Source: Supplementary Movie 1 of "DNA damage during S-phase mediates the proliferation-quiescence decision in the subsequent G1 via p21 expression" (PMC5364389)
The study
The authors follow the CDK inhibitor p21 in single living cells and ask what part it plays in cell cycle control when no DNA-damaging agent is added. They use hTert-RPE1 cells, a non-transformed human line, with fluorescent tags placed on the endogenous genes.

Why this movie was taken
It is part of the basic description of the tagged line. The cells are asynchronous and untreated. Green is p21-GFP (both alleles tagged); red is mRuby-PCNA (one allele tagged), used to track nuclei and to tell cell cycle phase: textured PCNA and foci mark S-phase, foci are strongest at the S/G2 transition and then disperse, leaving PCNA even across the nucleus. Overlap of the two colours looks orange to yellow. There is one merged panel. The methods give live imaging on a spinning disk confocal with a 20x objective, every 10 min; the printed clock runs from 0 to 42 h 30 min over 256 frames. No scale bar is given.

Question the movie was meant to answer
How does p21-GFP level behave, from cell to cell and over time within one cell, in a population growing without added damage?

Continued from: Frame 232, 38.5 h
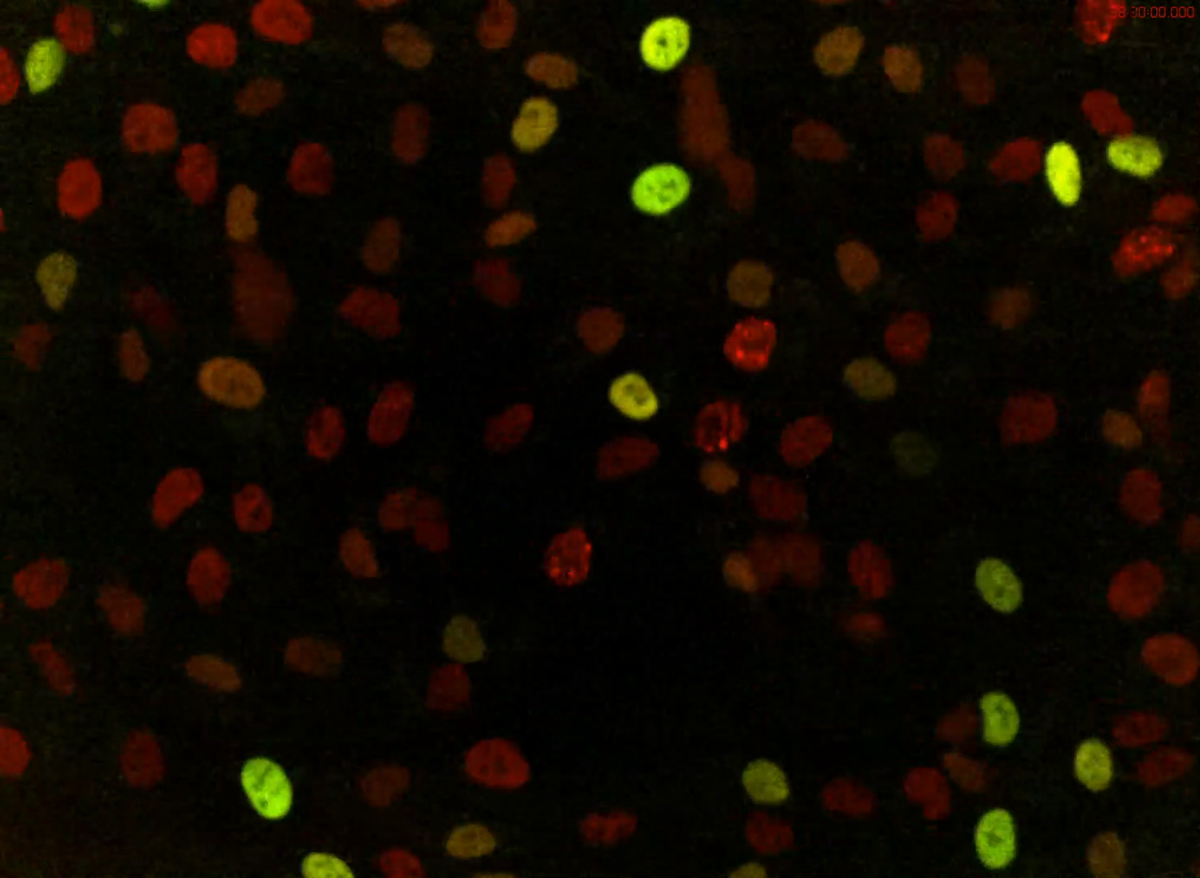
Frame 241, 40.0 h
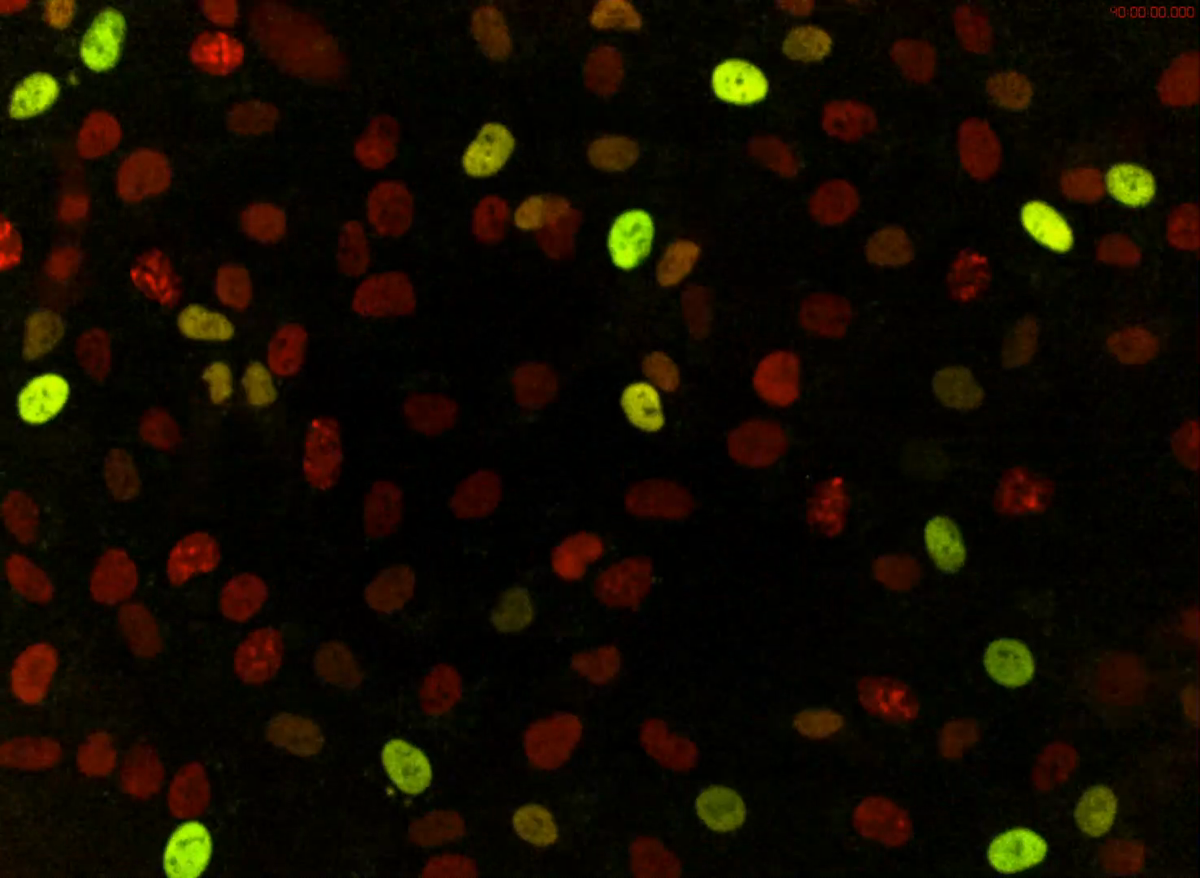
The large left-hand cell judged to be in G2 divides despite having gained p21, supporting that reading and showing that p21 rising before mitosis need not cause arrest. Its contents disperse by 39.3 h as the envelope breaks down, and by 40.0 h two small, clearly p21-positive nuclei lie side by side. Compaction and nuclear re-import could supply much of this early signal. A moderate nucleus just above them gains p21 without dividing, probably because synthesis outpaces turnover.

p21-low mothers at left and upper left leave p21-low pairs. The upper-central division instead leaves at least one weakly p21-positive daughter beside the bright cell, so a low mother does not guarantee low daughters.

Three central nuclei finish replication, two losing their coarse PCNA foci within about 10 min, yet all remain p21-low. Three right-central nuclei develop coarser foci, also without detectable p21. The trackable strongly p21-positive cells neither replicate nor divide; the new bright nucleus at the left edge migrated in.

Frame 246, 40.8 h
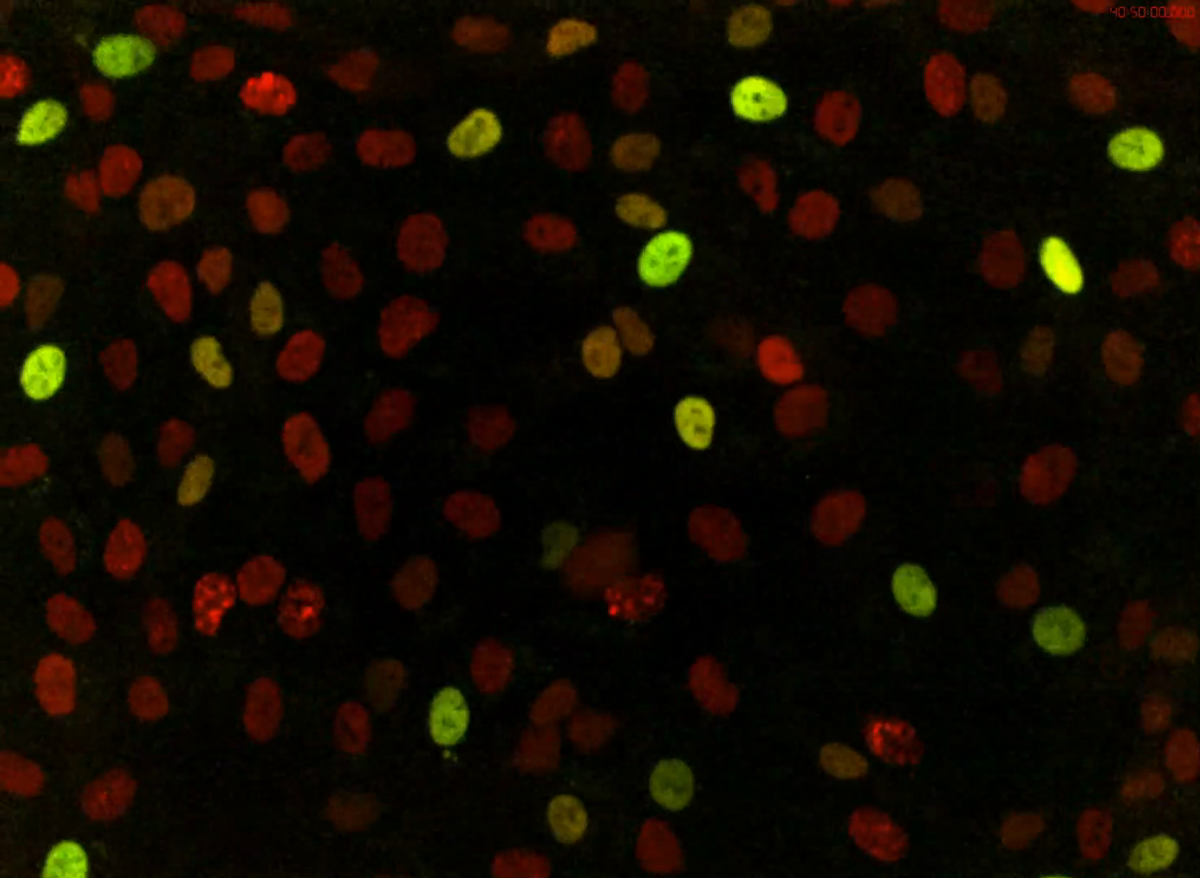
A moderately p21-positive nucleus on the right sheds its inhibitor without dividing. It shifts gradually toward PCNA, then loses detectable p21 between 40.7 and 40.8 h, while its adjacent p21-positive neighbour keeps its signal. So fast a drop suggests active degradation, probably by CRL4-Cdt2 as replication starts, but no foci confirm S-phase entry yet.

The three right-central nuclei finish replication one after another between about 40.3 and 40.7 h, and two left-hand nuclei lose coarse PCNA foci within about 10 min at the end. All five remain p21-low, so unloading again permits recovery without prompting it. Foci coarsen in two lower-left nuclei and a central one, without detectable p21.

A lower-central p21-low cell disperses PCNA at 40.5 h and leaves a p21-low pair by 40.8 h; a central cell enters mitosis at 40.7 h. The left-hand daughters born by 40.0 h crawl apart still p21-positive, so their signal was not merely transient compaction. The strongly p21-positive cells neither replicate nor divide.

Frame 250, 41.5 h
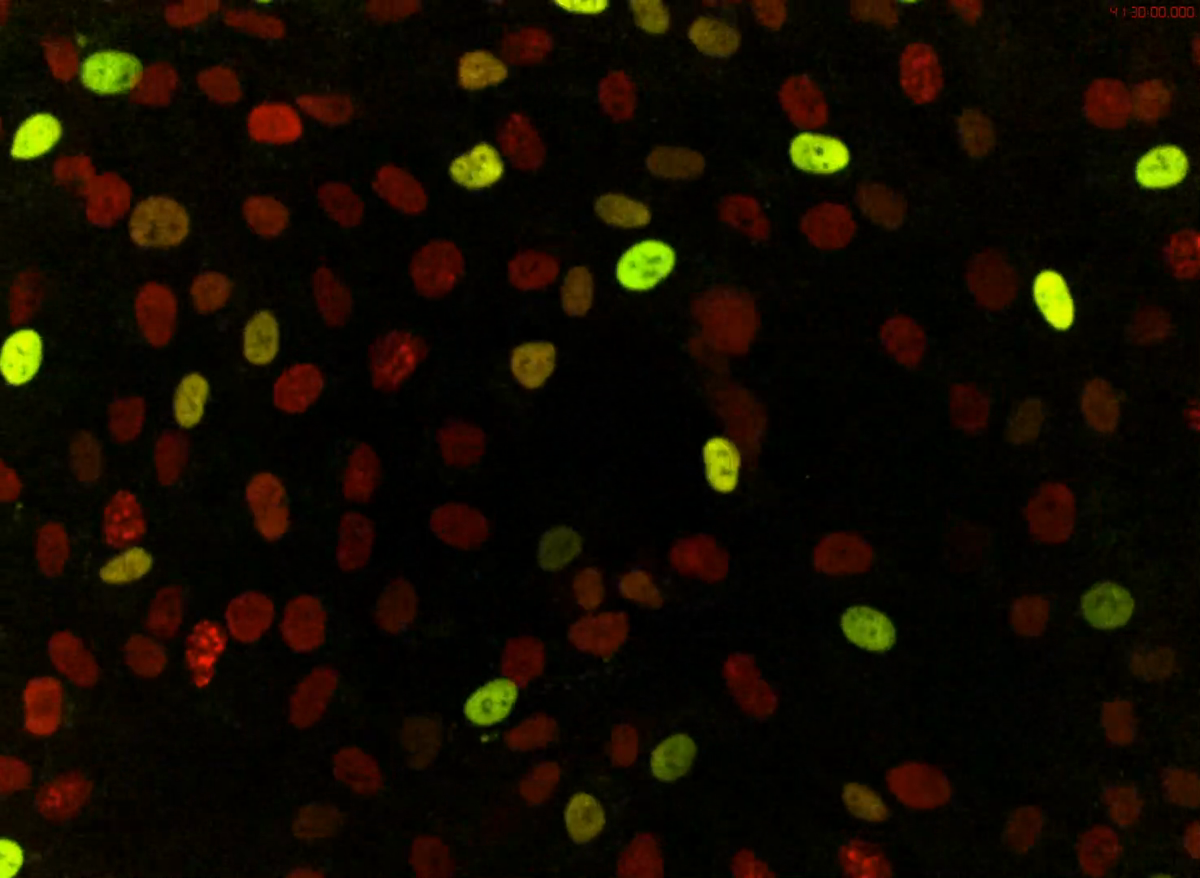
A large nucleus at the upper left regains p21 long after replication. It finished S-phase near 35.8 h and stayed evenly stained and p21-low for over four hours, but since about 40.3 h its p21 has climbed relative to PCNA, and it is clearly moderate by 41.5 h without dividing. Neighbours do not shift with it. Other cells divide about 3 h after losing foci, so it is probably delayed in G2, with p21 a cause or a consequence of the delay.

Two neighbouring p21-low cells right of centre enter mitosis together. Their nuclei are compact and evenly stained at 41.2 h, but by 41.3 h PCNA has spread through both enlarged cells as the nuclear envelopes break down. The matched timing could reflect sisters with similar cycles, or chance.

The central cell that entered mitosis at 40.7 h forms two small nuclei by about 41.2 h, with weak p21, too soon to separate inheritance from new synthesis. Its replicating neighbour loses PCNA foci by 41.3 h, as does a lower-right nucleus, and the right-hand member of a lower-left focal pair follows by 41.5 h. All three remain p21-low, while the other member keeps its foci. Foci coarsen in other nuclei on the left and at the lower right edge, without detectable p21.

A moderate upper-central nucleus appears to gain p21 modestly. The strongly p21-positive cells that can be followed neither replicate nor divide.

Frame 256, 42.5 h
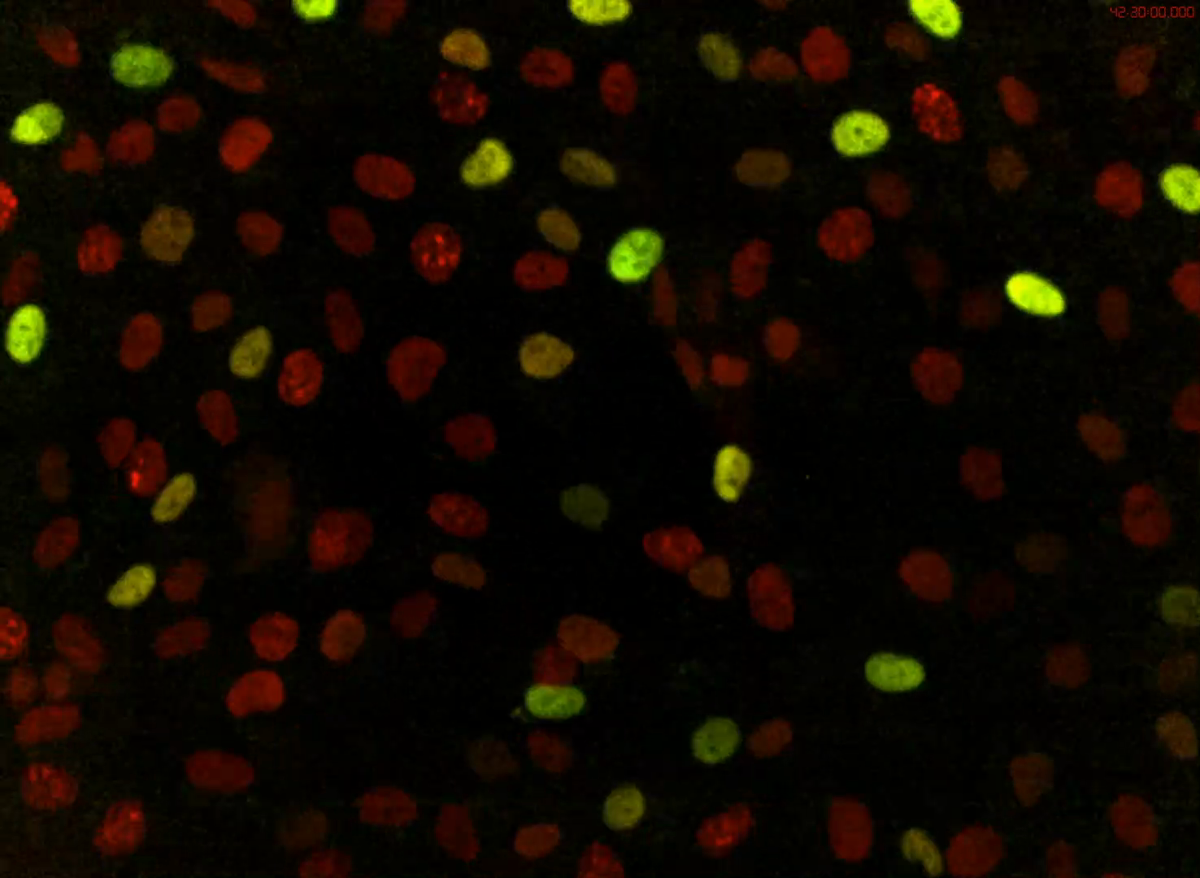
Four p21-low daughters emerge from the two neighbouring mitoses right of centre, their compact nuclei appearing from about 41.8 h. Beside the brightest right-hand cell, another p21-low cell disperses PCNA at 42.2 h and leaves a dim p21-low pair by 42.5 h. The central daughters seen at 41.2 h crawl far apart yet both keep weak p21, so they carry inhibitor well into early G1. A weakly p21-positive left-hand cell is dispersing its contents now, probably entering mitosis.

The lower-left focal nucleus loses PCNA foci by 42.0 h, followed by those at the lower right edge and left-centre; all remain p21-low. Foci coarsen in upper-right and upper-left-centre nuclei, without detectable p21. A weakly p21-positive nucleus at upper right shifts toward PCNA while its neighbour does not, suggesting modest p21 loss.

The strongly p21-positive cells that can be followed neither replicate nor divide. The movie thus ends with p21-high, probably arrested cells alongside cycling cells, but cells moving through the field prevent reconstructing most histories.

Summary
These RPE1 cells choose between replicating and pausing, with p21 as a CDK2-inhibiting brake whose level reflects synthesis (p53-driven in other work) against degradation. The population is split from 0 h: most nuclei hold PCNA with little p21, while a few are p21-rich. By 10.7 h a middle class appears, and the mixture persists to 42.5 h as the field fills through division and immigration. Nuclei with PCNA foci show no detectable p21 throughout, fitting CRL4-Cdt2 destruction during replication. In about twenty cells followed from loss of foci to nuclear envelope breakdown, this G2 lasts roughly 2.3–3.7 h; most stay p21-low throughout, but at least three regain p21 and still divide (27.0–30.5, 35.3–37.5 and 36.4–39.3 h). Daughters gain p21 in G1, from p21-positive mothers (18–21.3, 30.5–31.3 h) and also from p21-low ones: one born near 22 h becomes very p21-rich by 31.3 h. Other cells shed p21 without dividing, including one strongly positive for about nine hours (gone by 9.5 h). The most durable p21-high cell lasts from 7.0 to 40.7 h without foci or mitosis and is probably arrested.

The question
The movie answers this well for pattern and partly for cause. Variation between cells is clear: frames at 0, 26.7, 38.5 and 42.5 h all contain p21-low, moderate and very high nuclei without added damage. Within single cells p21 is dynamic: undetectable while foci are visible, returning in G2 in a minority and in G1 after mitosis in others, sustained in some, and lost within minutes to hours in others. The best sequences are 27.0–31.3 h for S-phase exit, recovery, mitosis and p21-positive daughters in one family, 21.8–31.3 h for a rise in a daughter of a p21-low mother, and 0.8–1.2 and 40.7–40.8 h for loss. It does not show the cause of the variation or true levels in the brightest nuclei, which saturate and probably add to their apparent PCNA. Many histories stay incomplete because cells migrate. Permanent arrest is not established.

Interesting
First, p21 return after S-phase is uneven, and cells that regain it pass it through mitosis. Release from degradation may only permit accumulation, with synthesis set by p53 activity carried over from the mother's S-phase. Confidence is moderate, as weak p21 may go undetected. Quantify p21 from S-phase exit into the daughters alongside 53BP1 and p53 reporters, with and without p53 depletion.

Second, four p21-positive cells lose all p21 without dividing (1 h, 9.5 h, 32.7 h, 40.8 h). Their PCNA is low at that point and then rises in at least one, as expected if quiescent cells, which lower PCNA (PMC5464964), re-enter the cycle. Confidence is moderate for the loss and low for re-entry, since foci were not caught. Measure p21 loss against a CDK2 sensor and S-phase onset, with Skp2 or Cdt2 depleted.

Third, p21 may lengthen G2: one p21-positive cell without foci waits about eight hours before dividing (25.3–33.3 h), and another, evenly stained since 35.8 h, gains p21 from 40.3 h and has not divided by 42.5 h. Confidence is low, with two cells and phase inferred from PCNA alone. Compare G2 length with p21 level in many cells, with and without p21.

